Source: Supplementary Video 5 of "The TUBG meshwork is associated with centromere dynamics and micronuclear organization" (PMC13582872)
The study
The authors use live and fixed imaging of human cells to ask how γ-tubulin relates to centromeres and nuclear organization in interphase, with and without stress.

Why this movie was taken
It is part of a comparison of two TUBG mutants at serine 131, one that cannot be phosphorylated (Ser131Ala) and one that mimics phosphorylation (Ser131Asp); this one is Ser131Asp. Live U2OS (human osteosarcoma) cells stably express an shRNA that lowers endogenous TUBG, and mCherry-CENP-A, a centromere marker (magenta). They transiently express TUBG-GFP Ser131Asp (green); imaging of mutants began 12 h after transfection. The name of the line suggests that it may also carry normal TUBG-GFP; the text is unclear. Cells are in 5 µM cisplatin, a DNA-damaging drug, during filming. Single two-colour panel; confocal maximum intensity projections of Z-stacks (1 µm steps), stated interval 2.5 min, 121 frames. No clock or scale bar is visible in the frames seen.

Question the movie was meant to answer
How are the mutant TUBG (green) and the centromeres (magenta) distributed over time, and does their spatial relationship change?

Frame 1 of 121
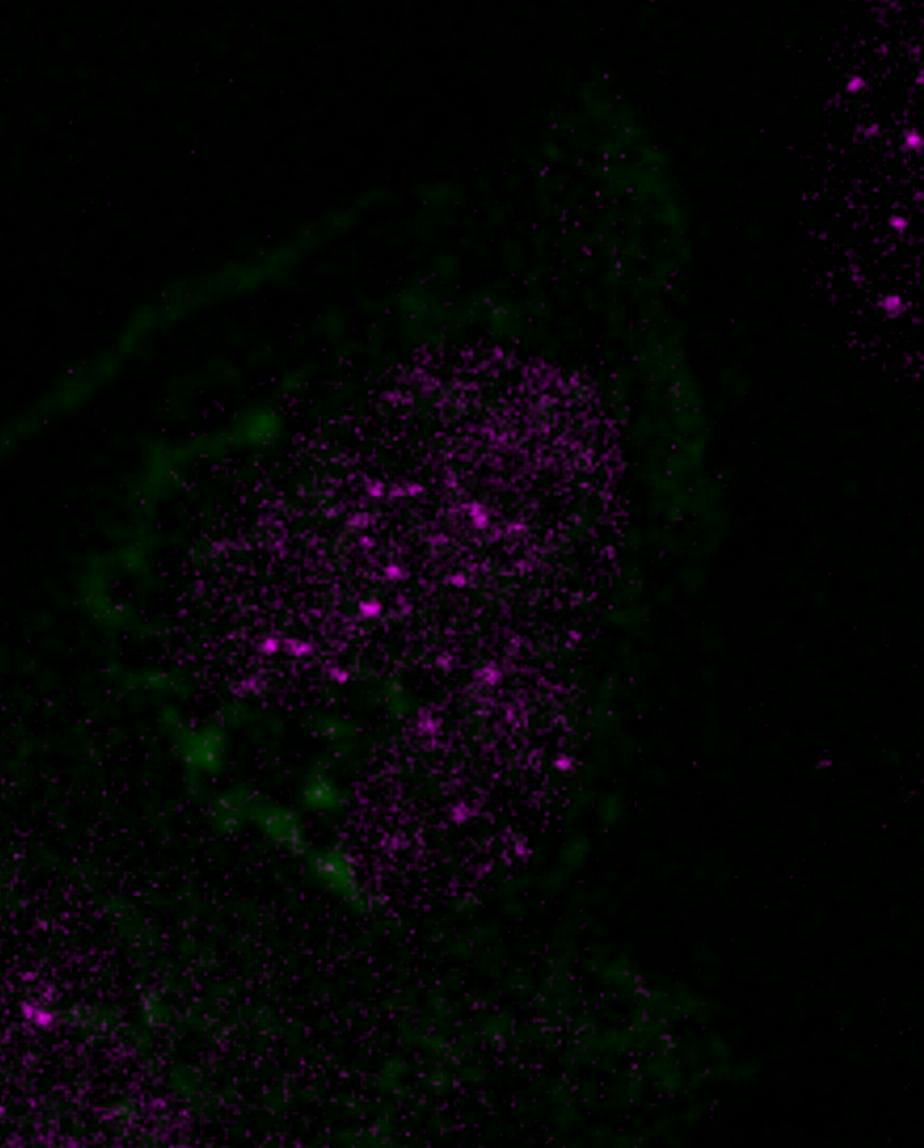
The central U2OS cell is in interphase: mCherry-CENP-A, the histone H3 variant that marks centromeric chromatin, sits in well over a dozen separate foci scattered through one large nucleus, with no alignment that would suggest mitosis. A fainter haze of CENP-A outlines the nucleoplasm, probably protein outside centromeres, as expected when it is overexpressed. The nucleus is deeply indented on one side, so its lower part forms a lobe.

γ-Tubulin is best known for nucleating microtubules at centrosomes, but in other work it also forms cytosolic and nuclear-envelope-associated structures and enters the nucleus. Here, TUBG-GFP Ser131Asp is weak and mostly cytoplasmic, gathering in patches within and beside the indentation and faintly along the cell margins. None can be called a centrosome with confidence. Little TUBG lies over the centromeres, and a projection could stack cytoplasmic signal above or below the nucleus onto it anyway.

Neighbouring nuclei also carry CENP-A foci; the one at upper right has almost no TUBG-GFP, consistent with uneven transient expression. Cisplatin crosslinks DNA and should trigger damage signalling, though no damage marker is imaged. The test is whether this phosphomimetic TUBG changes its distribution relative to the centromeres over about five hours.

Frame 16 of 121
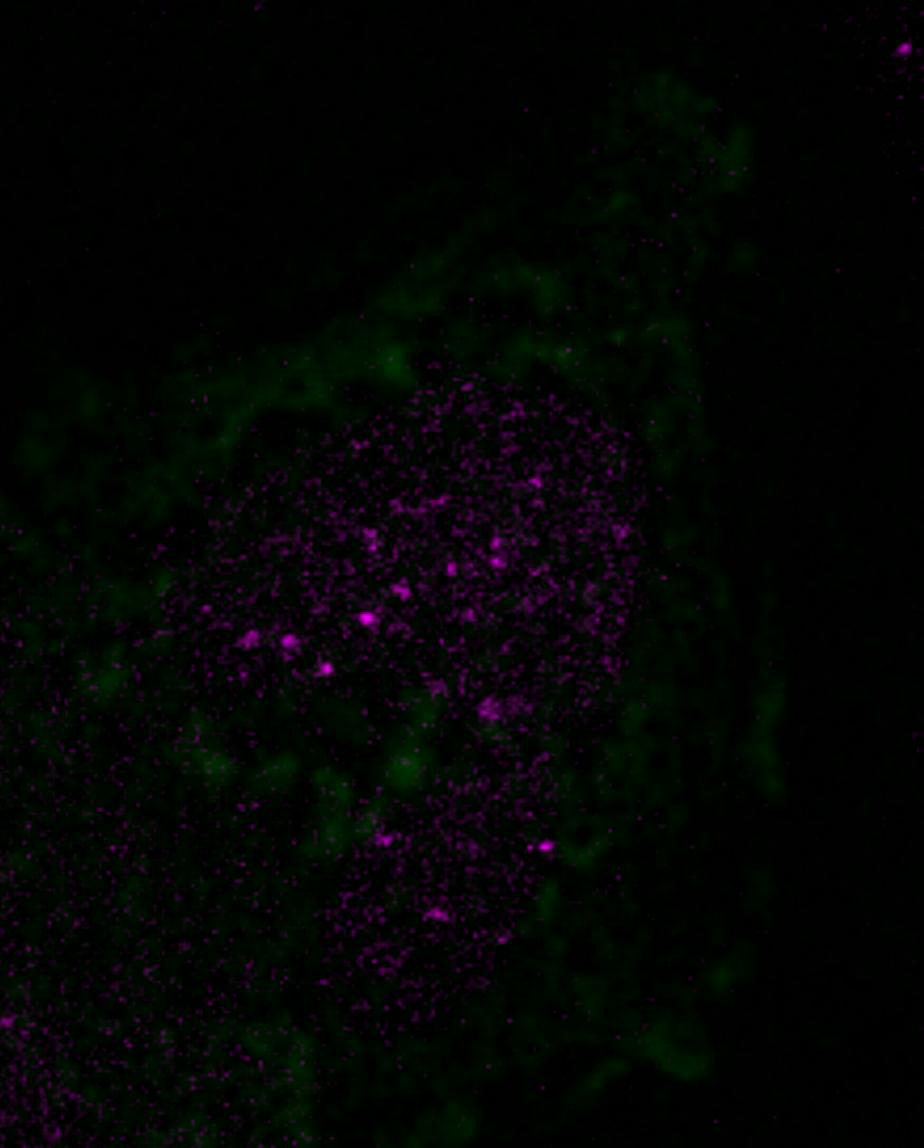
The nucleus is stretched into two lobes joined by a narrower neck, while the cell stays in interphase. Most of this happens quickly, within about 10 minutes: between frames 5 and 9 the lower lobe moves away from the main body, the nucleus lengthens by roughly 15% and the neck narrows to about half its width. From then to frame 16 the new shape is held. The brightest CENP-A foci in the lobe travel with it. Foci in the main body, including the row along the indentation's edge, largely keep their arrangement. Centromeres therefore appear to be carried by the surrounding chromatin as the nucleus deforms, with little sign of independent long-range movement.

TUBG-GFP Ser131Asp patches remain in the cytoplasm of the indentation, and some now lie closer to the neck and lobe. The TUBG-rich region could hold a microtubule-organizing centre, and cytoskeletal forces are probably reshaping the nucleus, but no microtubules, actin or lamina are labelled. TUBG shows no sustained overlap with the centromeres. Without an untreated comparison, the deformation cannot be attributed to cisplatin or the mutant.

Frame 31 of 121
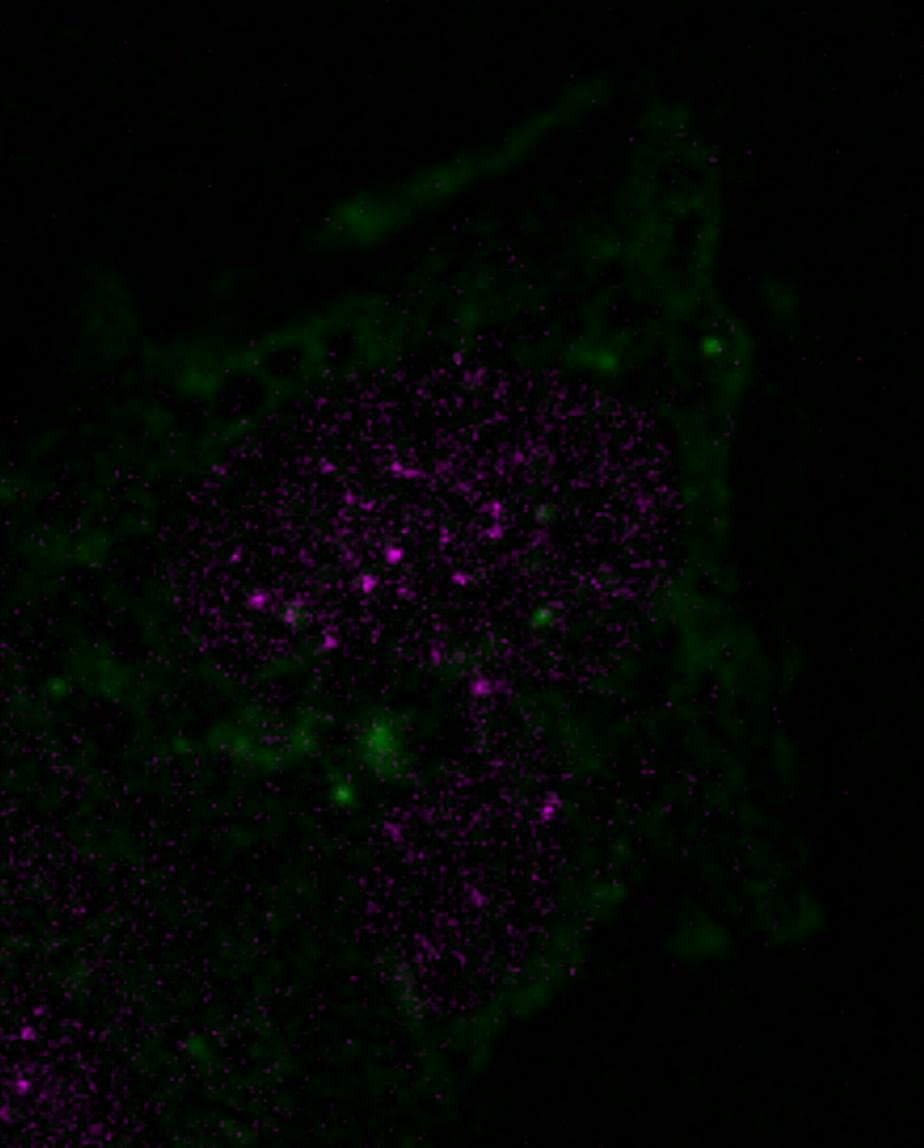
TUBG-GFP Ser131Asp is condensing from diffuse patches into compact foci. From about frame 23, foci appear near the cell margin and beside the nucleus; by frames 26 to 29 others stand out in the indentation next to the lobe. One or two of these could be centrosomal, but the cell has too many for all to be. Rising expression of a transient construct, small assemblies or aggregates, or protein in vesicles could produce the rest. A thin TUBG line also crosses the nuclear neck around frames 22 to 26, probably cytoplasm lying in the crease above or below it.

By frame 29 one TUBG focus also projects over the main nuclear body, and fainter ones follow. One faint patch touches a CENP-A focus at frame 31, but a single projected frame cannot establish contact, or even nuclear location.

The nucleus keeps its stretched, two-lobed shape. Centromeres at the neck and outer lobe hold nearly the same distance from those in the main body at frames 16 and 31, and only the lower lobe focus swings slightly outward. The whole nucleus shifts together, as expected if chromatin carries its centromeres, although the cell margin below the lobe draws in over the same period.

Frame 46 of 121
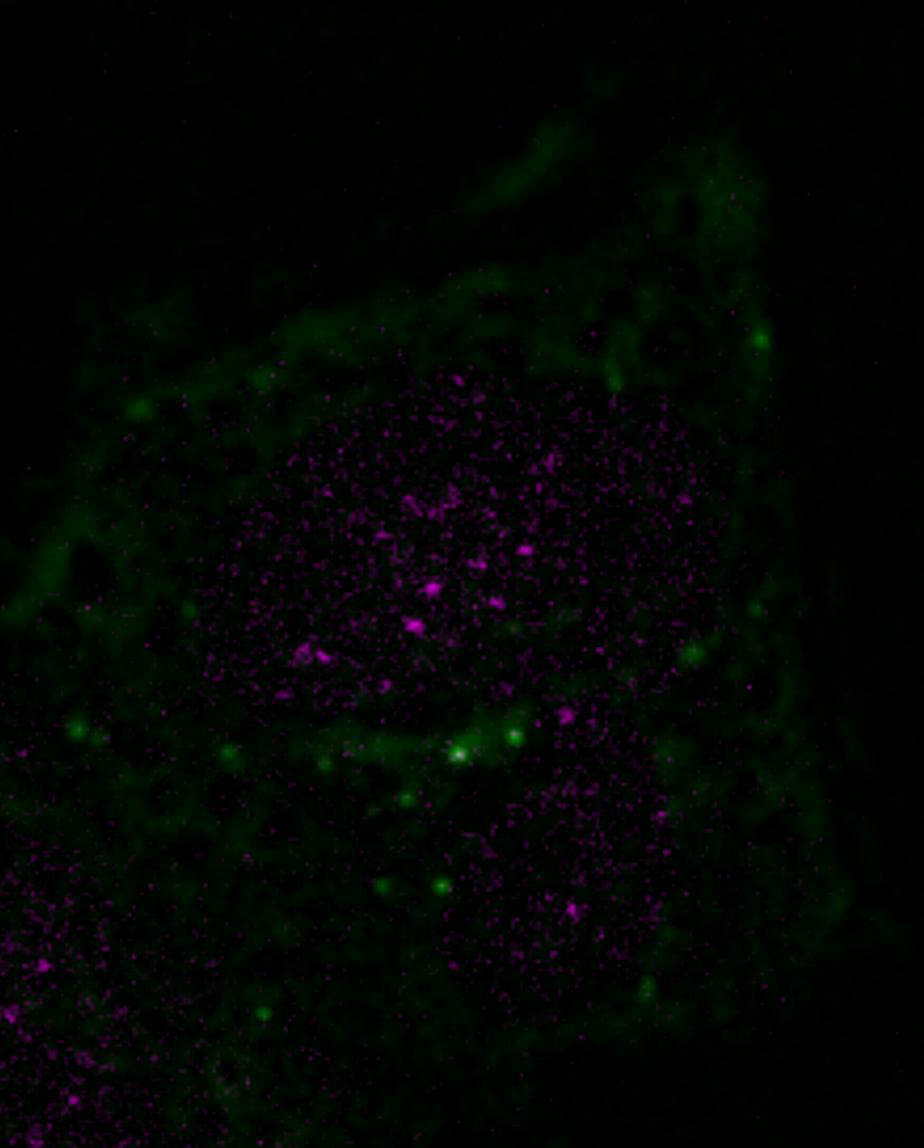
TUBG-GFP Ser131Asp continues to concentrate locally: the broad patch in the nuclear indentation resolves into two neighbouring foci from about frame 39, clearest at frames 43 to 46, embedded in a weaker band along the main body's edge. This pair is now the best centrosome candidate, but similar foci elsewhere and the lack of a centriole marker leave it unproven.

The TUBG focus that projected over the nucleus moves toward the nuclear margin, travelling several times farther than nearby CENP-A foci. The fainter patch likewise crosses the centromere row: it approaches one CENP-A focus by frame 34, coincides with it in projection at frame 35, lies on its far side by frame 36 and keeps going. Such complete but single-frame overlap favours TUBG structures travelling in cytoplasm above or below the nucleus, perhaps by microtubule-based transport, over stable centromere attachment. The frame 31 contact was probably part of this passage.

The lobe and neck shift sideways more than the main body, carrying their centromeres. Cytoplasm has also filled out beside the lobe, consistent with continued cell-shape change deforming an interphase nucleus.

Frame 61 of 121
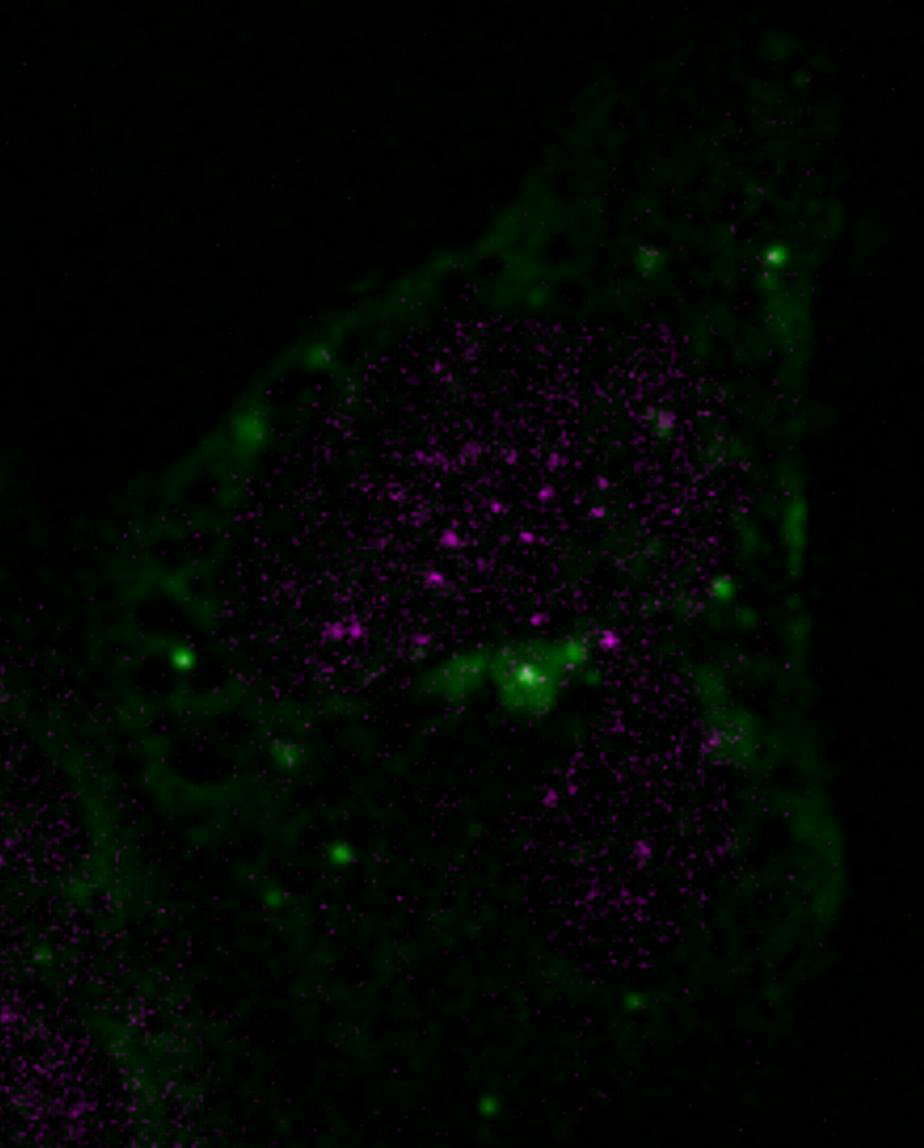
The TUBG-GFP Ser131Asp pool in the indentation is consolidating. Its band and two foci, with small satellites still distinct at frames 49 to 53, contract into a compact, brighter mass around one dominant focus by frames 59 to 61. This resembles inward gathering at a perinuclear organizing centre, but merging aggregates or vesicles would look similar.

The cell is also repolarizing: its upper-left margin retracts into a straight, then concave edge by frame 56, while the upper-right protrusion lengthens. Both nuclear lobes follow that way, and the TUBG mass moves with the neck, suggesting mechanical coupling or shared cytoplasmic flow. The bright CENP-A focus at the neck stays beside the mass without merging, and other centromeres largely keep their pattern.

At upper right, a TUBG focus overlaps mCherry signal within the nuclear outline at frames 59 and 61. It was probably at the nuclear edge earlier, with the advancing nucleus sliding across it in projection, so centromere binding is not shown.

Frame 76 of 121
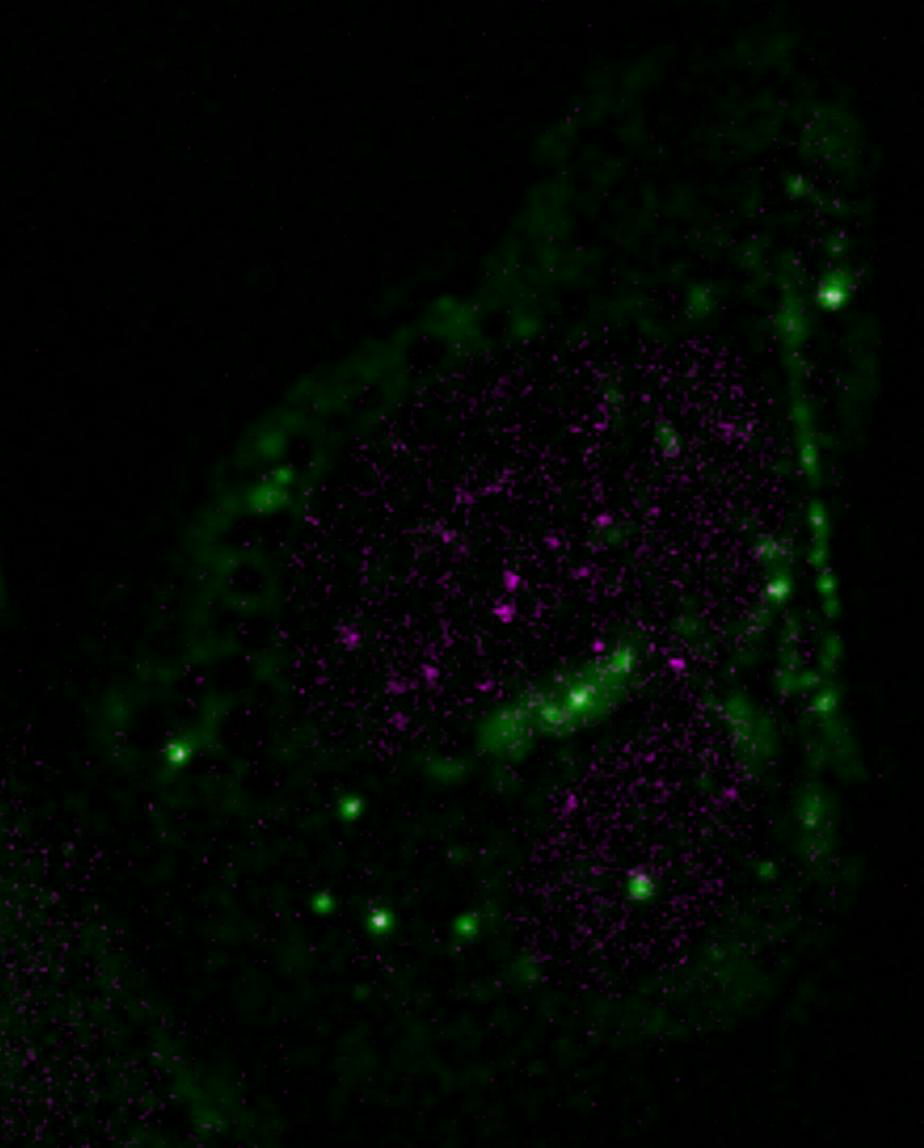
TUBG-GFP Ser131Asp is spreading along the nuclear indentation: by frame 66 the compact mass has become an oblique bar, keeping one dominant focus inside and a second at its neck end. This weakens the idea of continued inward gathering. The bright neck CENP-A focus remains a neighbour, but the gap to that end focus nearly doubles by frame 72, arguing against a fixed attachment.

Along the cell's right side, TUBG assembles into linear structures. A short bright segment at the margin at frames 61 to 63 becomes a beaded line by frame 66 and lengthens by 76, and around frames 69 to 72 a fainter second strand runs parallel on its nuclear side. In other work γ-tubulin forms polar cytosolic filaments called γ-tubules, and thinner γ-strings [PMC6123723]; γ-tubules are a good candidate, but a membrane fold or material aligned along cytoskeletal fibres could look similar.

Foci from the lower cytoplasm move inward as the lower lobe rounds up. Between frames 73 and 76 one moves from the lobe's lower edge onto its CENP-A focus at a fairly steady pace, as a focus crossing over or under the nucleus would. Several cytoplasmic foci also show mCherry-channel signal, so bleed-through or autofluorescent vesicles could mimic colocalization.

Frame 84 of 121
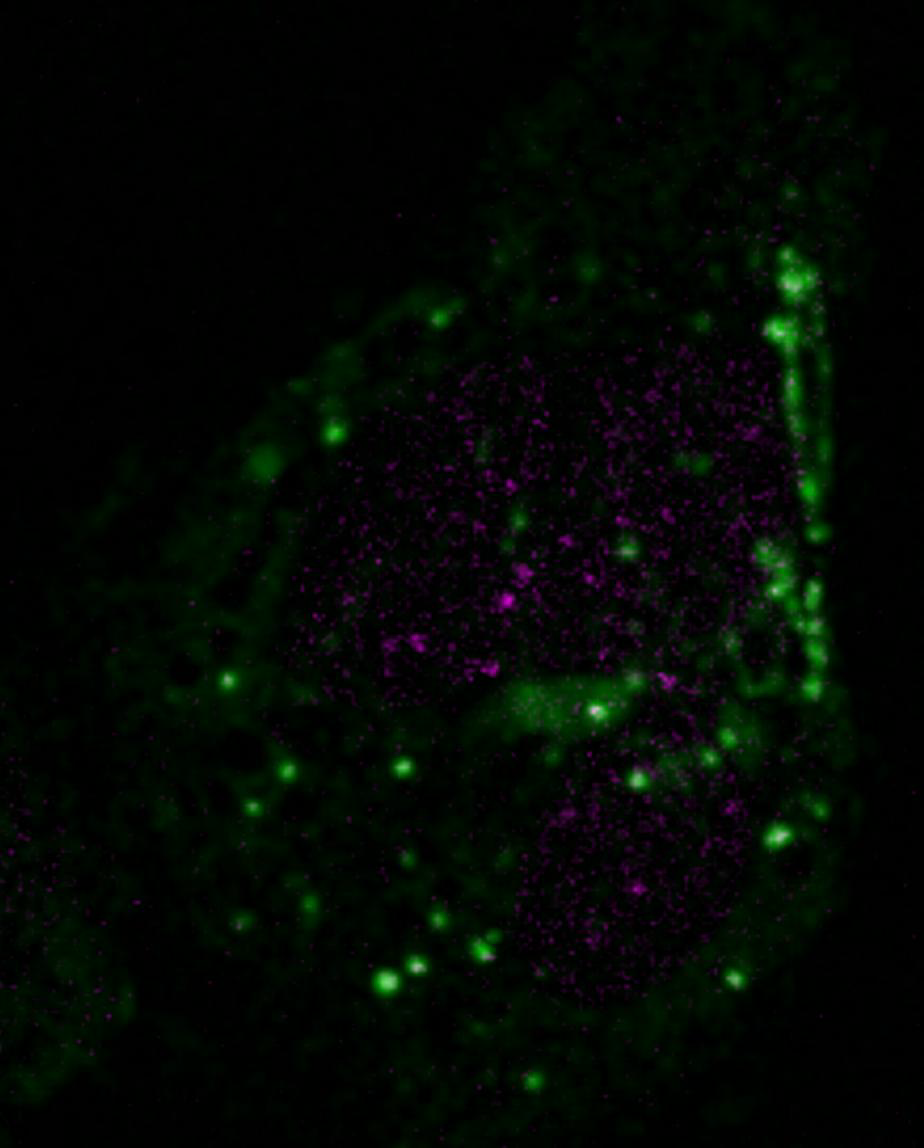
TUBG-GFP Ser131Asp is moving past a centromere rather than staying bound to it. The focus that lay over the lobe's CENP-A focus leaves after frame 77 and continues the same way at a similar pace, reaching the neck end of the lobe by frames 83 to 84, while CENP-A stays near the lobe's centre. A fainter TUBG focus crosses the same spot around frame 80 and is gone by frame 81. This supports superposition or brief encounters, with transport in cytoplasm over or under the nucleus the likelier cause.

The lateral TUBG line brightens and extends upward; its upper part, a single line at frames 77 to 81, shows two nearly parallel beaded strands with clustered foci by frames 83 to 84, while its lower end shortens. Neighbouring γ-tubules, the edges of a membrane fold or assemblies along cytoskeletal bundles could all look paired in this way.

The indentation pool broadens and turns as the lobes shift, keeping its dominant focus. Its end focus again nears the neck centromere, so the earlier widening was not a lasting separation. Other centromeres largely keep their arrangement.

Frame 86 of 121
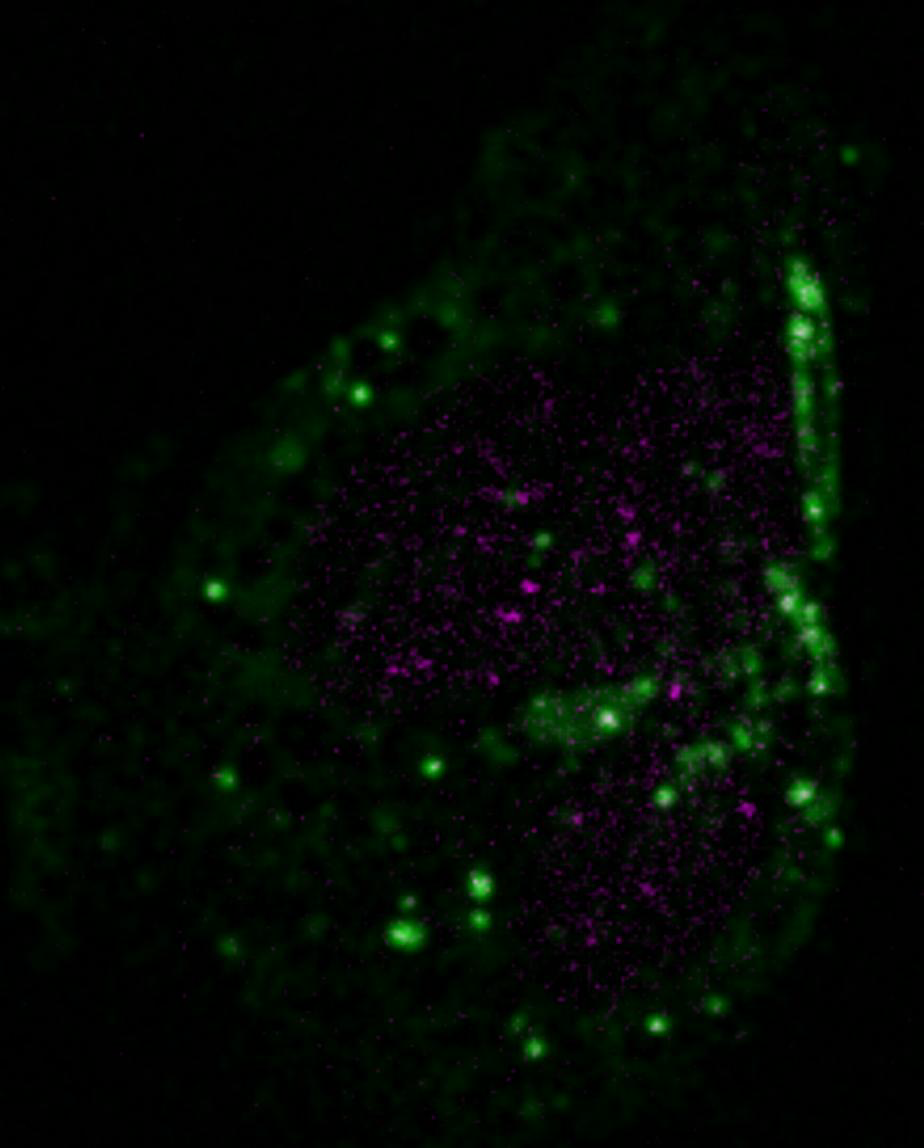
TUBG-GFP Ser131Asp behaves as at least two populations over these five minutes: larger assemblies anchored in the cytoplasm around the nucleus, and small mobile foci. The indentation pool loses its tapering outer end and becomes shorter, while its dominant focus and end focus persist. The main nuclear body settles slightly toward the lobe and the lobe shifts sideways, so deformation of the cytoplasm between them may explain the shortening as well as redistribution of protein.

The neck CENP-A focus stays beside the pool's end focus at almost the same spacing, and both move with the nucleus. They remain neighbours without merging, which shared confinement at the neck could explain without binding.

By contrast, the cytoplasmic foci beside and below the lobe rearrange between successive frames, too quickly to match each one with confidence. This fits mobile vesicles or small assemblies, probably carried along the cytoskeleton. The lateral strands persist, so they are not a momentary alignment of foci.

